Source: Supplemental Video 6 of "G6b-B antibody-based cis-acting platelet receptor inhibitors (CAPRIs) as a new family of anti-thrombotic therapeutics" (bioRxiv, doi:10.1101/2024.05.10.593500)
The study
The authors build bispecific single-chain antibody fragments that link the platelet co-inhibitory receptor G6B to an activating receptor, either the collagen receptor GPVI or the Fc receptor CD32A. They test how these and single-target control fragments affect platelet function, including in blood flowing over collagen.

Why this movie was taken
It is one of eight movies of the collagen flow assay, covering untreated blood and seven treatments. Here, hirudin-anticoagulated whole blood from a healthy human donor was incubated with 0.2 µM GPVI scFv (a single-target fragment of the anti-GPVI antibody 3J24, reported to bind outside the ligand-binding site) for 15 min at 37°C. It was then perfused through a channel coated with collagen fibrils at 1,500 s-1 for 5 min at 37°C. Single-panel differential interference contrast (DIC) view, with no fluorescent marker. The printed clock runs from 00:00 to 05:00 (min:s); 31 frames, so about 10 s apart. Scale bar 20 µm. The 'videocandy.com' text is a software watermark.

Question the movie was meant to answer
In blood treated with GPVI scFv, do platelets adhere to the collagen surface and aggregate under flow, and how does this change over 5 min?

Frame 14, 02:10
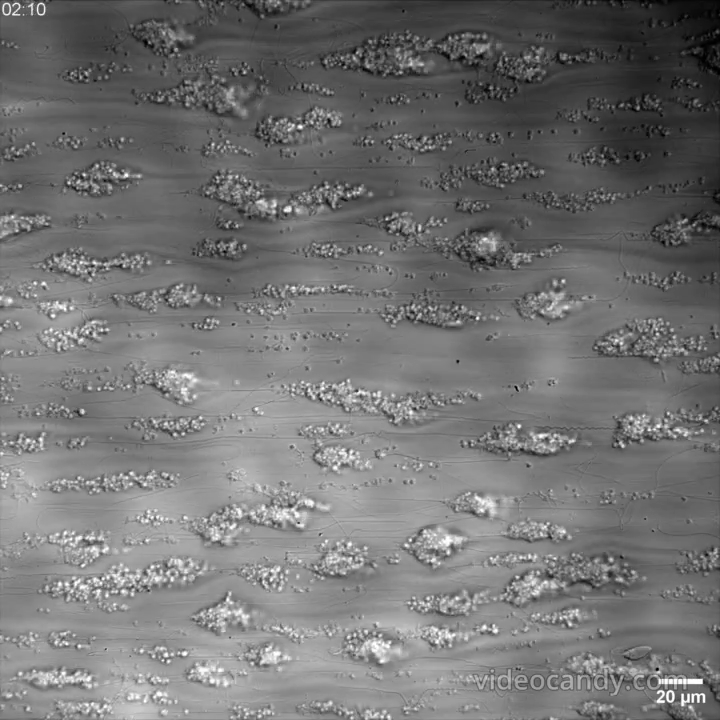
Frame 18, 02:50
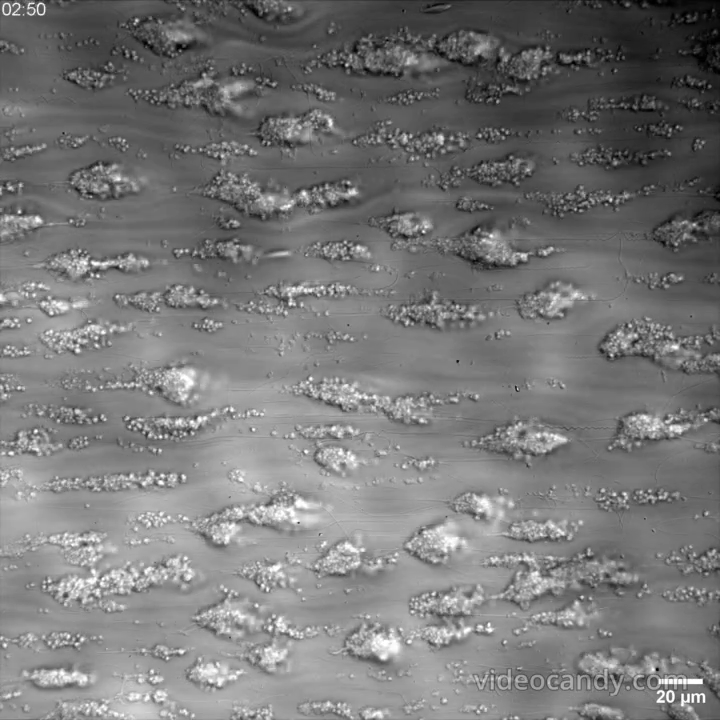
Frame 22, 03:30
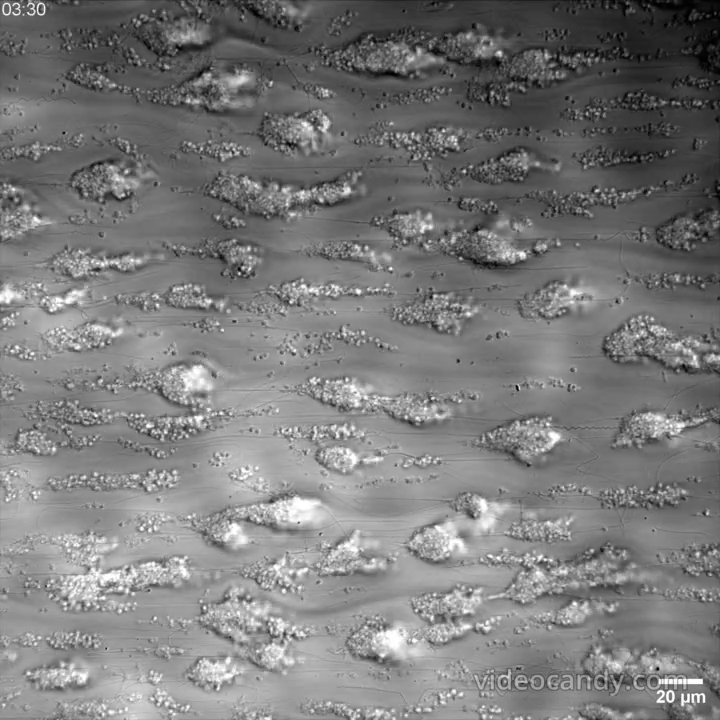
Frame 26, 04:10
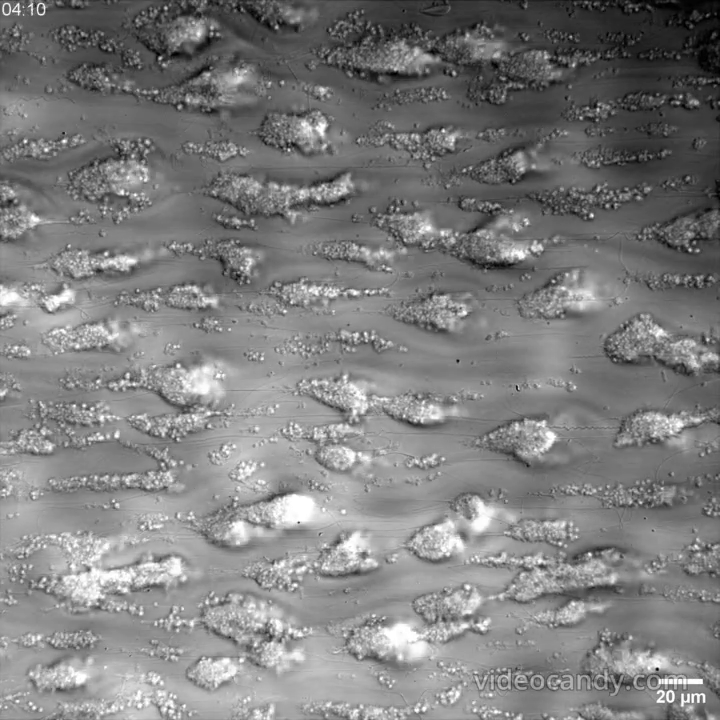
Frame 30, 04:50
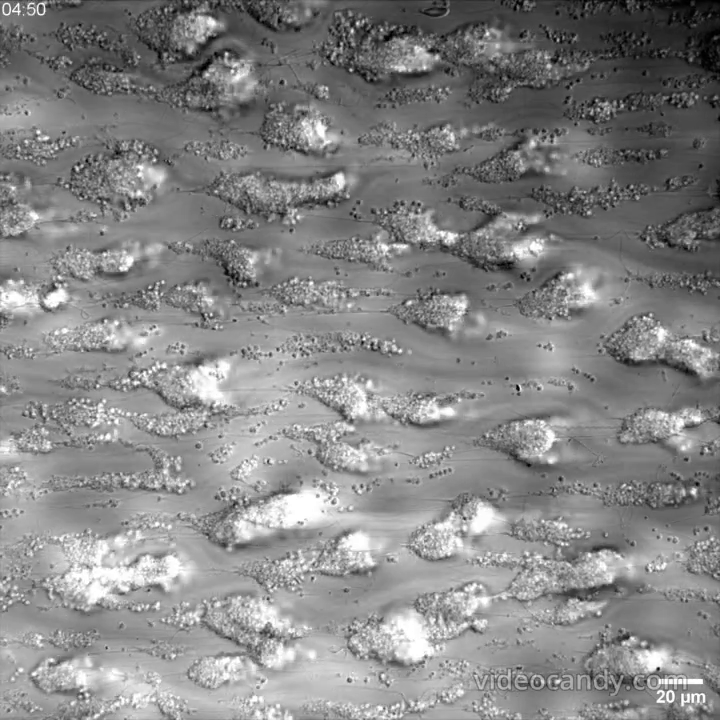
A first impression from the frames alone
Platelet aggregates tighten, round up and split into lobes although hirudin blocks thrombin. Seen: loose, knobbly clusters become shorter, smooth-edged bodies whose single platelets can no longer be resolved. One long string becomes two dense lobes joined by a narrow bridge while its base stays in place. Known: platelet actomyosin can pull through αIIbβ3, and thrombin is a strong driver of contraction. Inference: ADP, thromboxane and residual collagen signalling are enough to drive compaction within minutes under arterial shear, even with GPVI occupied by the scFv. Necking into lobes suggests several contraction centres fixed to separate anchor points rather than one shrinking mass. Drag folding the edges inward, and blur from cells above the focal plane, are alternatives.

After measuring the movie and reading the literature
Platelet clumps contract inward without thrombin, under flow
With thrombin blocked, platelet clumps on collagen draw inward under fast flow, losing about 30% of their footprint in 100 s (median of 42 tracked clumps); their cause was not tested here, none of the four clumps inspected split into lobes, and thrombin-free contraction was already known.

Not tested, and not testable here: whether myosin drives the movement, which agonist triggers it, and whether packing density rises in 3D. What follows is motion, not mechanism.

Platelets on collagen first form loose, knobbly clumps that later look like dense, smooth bodies. The first reader proposed that the clumps contract without thrombin and pinch into lobes. I tested these separately.

The contraction is real. Following platelet texture between frames 10 s apart, about 1,065 of 1,103 aggregate-frames (97%, repeated views of about 46 aggregates) shortened along flow, by 1-3% per step. Chained over frames 11-21, the same material lost a median 31% of its footprint in 42 aggregates. Synthetic shrinkage and expansion were recovered, reversed time gave the opposite sign, and the substrate did not strain. Platelet-free patches had a small inward bias across flow. The right end moved left in 90-100% of aggregates; the left end moved inward less consistently. Tails and collagen loops trail right, so I infer left-to-right flow and retreat against drag; isolated platelets did not move enough to verify it.

Splitting was not seen at any of the four sites inspected. The long string's bridge widened from about 30 to 40-51 px; one other place in its mask narrowed, which I read as a mask hole because the image shows a continuous body. The lobed pairs began as separate clusters. Loss of single-platelet detail is at least partly blur.

Tightening recurred in 5 of 5 other movies, with footprint ratios of 0.69-0.72 in four and 0.85 with glenzocimab. It is therefore not specific to GPVI scFv. The glenzocimab difference is early and mostly along flow; it is gone in late mean strain, and across flow in the largest aggregates. GPVI scFv was itself slower early than the four movies without a GPVI ligand. With one movie per condition and a refocused glenzocimab start, this is a weak lead.

Best explanation: platelet actomyosin contraction. It rests on the nearest paper I opened, where aggregates in citrated blood under flow pull inward against drag, depending on myosin, P2Y12 and thromboxane (PMC6416331). PPACK-treated blood on collagen also shows local aggregate contraction, after flow stops (PMC9192180). Narrowing with height gain remains a rival. The preprint's panels for this experiment, Figs 6A and 6B, plot coverage and volume only, and its text does not mention thrombus contraction.

Next: apply the strain measurement to all five experiments, adding blebbistatin and confocal volume.

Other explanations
1) Height gain at constant packing density: about 10-15%. For: blur and saturation increase, and packing was not measured. Against: platelets added on top do not by themselves move existing ones inward.
2) Drag: about 5% as sole cause. If flow were right to left (not excluded by measurement), leftward motion of free ends would be drag. Against: shrinkage across flow, and tails trailing right.
3) Defocus, drift or scaling: under 3%; substrate strain is about 0, with a small y bias noted.
4) Several contraction centres producing necks: not supported at the 4 sites inspected; one mask notch goes the other way and was not resolved. Other aggregates were not checked for necking.

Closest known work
Nearest, opened: PMC6416331 (Ting 2019). Aggregates from citrated blood under flow on collagen/VWF; platelets translocate to the centre and pull a post against drag; lower force with myosin, GPIb, αIIbβ3, P2Y12 or thromboxane inhibition; less compacted with blebbistatin. Same: contraction under shear against drag. Differs: block-and-post sensor, no GPVI ligand, force rather than strain.
Opened: PMC9192180 (Trigani 2022). PPACK-treated blood on collagen, many local aggregates contract, reduced by aspirin. Differs: 100 s-1, scored after flow stopped.
Opened: PMC10877441 (Kenny 2024). Myosin IIA and GPVI signalling. Differs: no strain of thrombi on collagen.
Listed only, not opened: PMC4452546, PMC9804350, on anti-GPVI agents and thrombus formation.
Left as new: only per-aggregate strain during 1,500 s-1 flow in hirudin blood, with GPVI ligands compared in single movies.

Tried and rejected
First tracking script returned no output, replaced. Texture cover rises with growth and does not isolate compaction. Texture grain coarsens through blur and cannot show packing. Isolated platelets gave no flow direction. Lobe splitting not found at 4 of 4 sites. An unmatched comparison of conditions was replaced by size classes because larger aggregates strain less. An earlier wording, that GPVI scFv leaves compaction unchanged and glenzocimab halves it, was withdrawn as too wide.

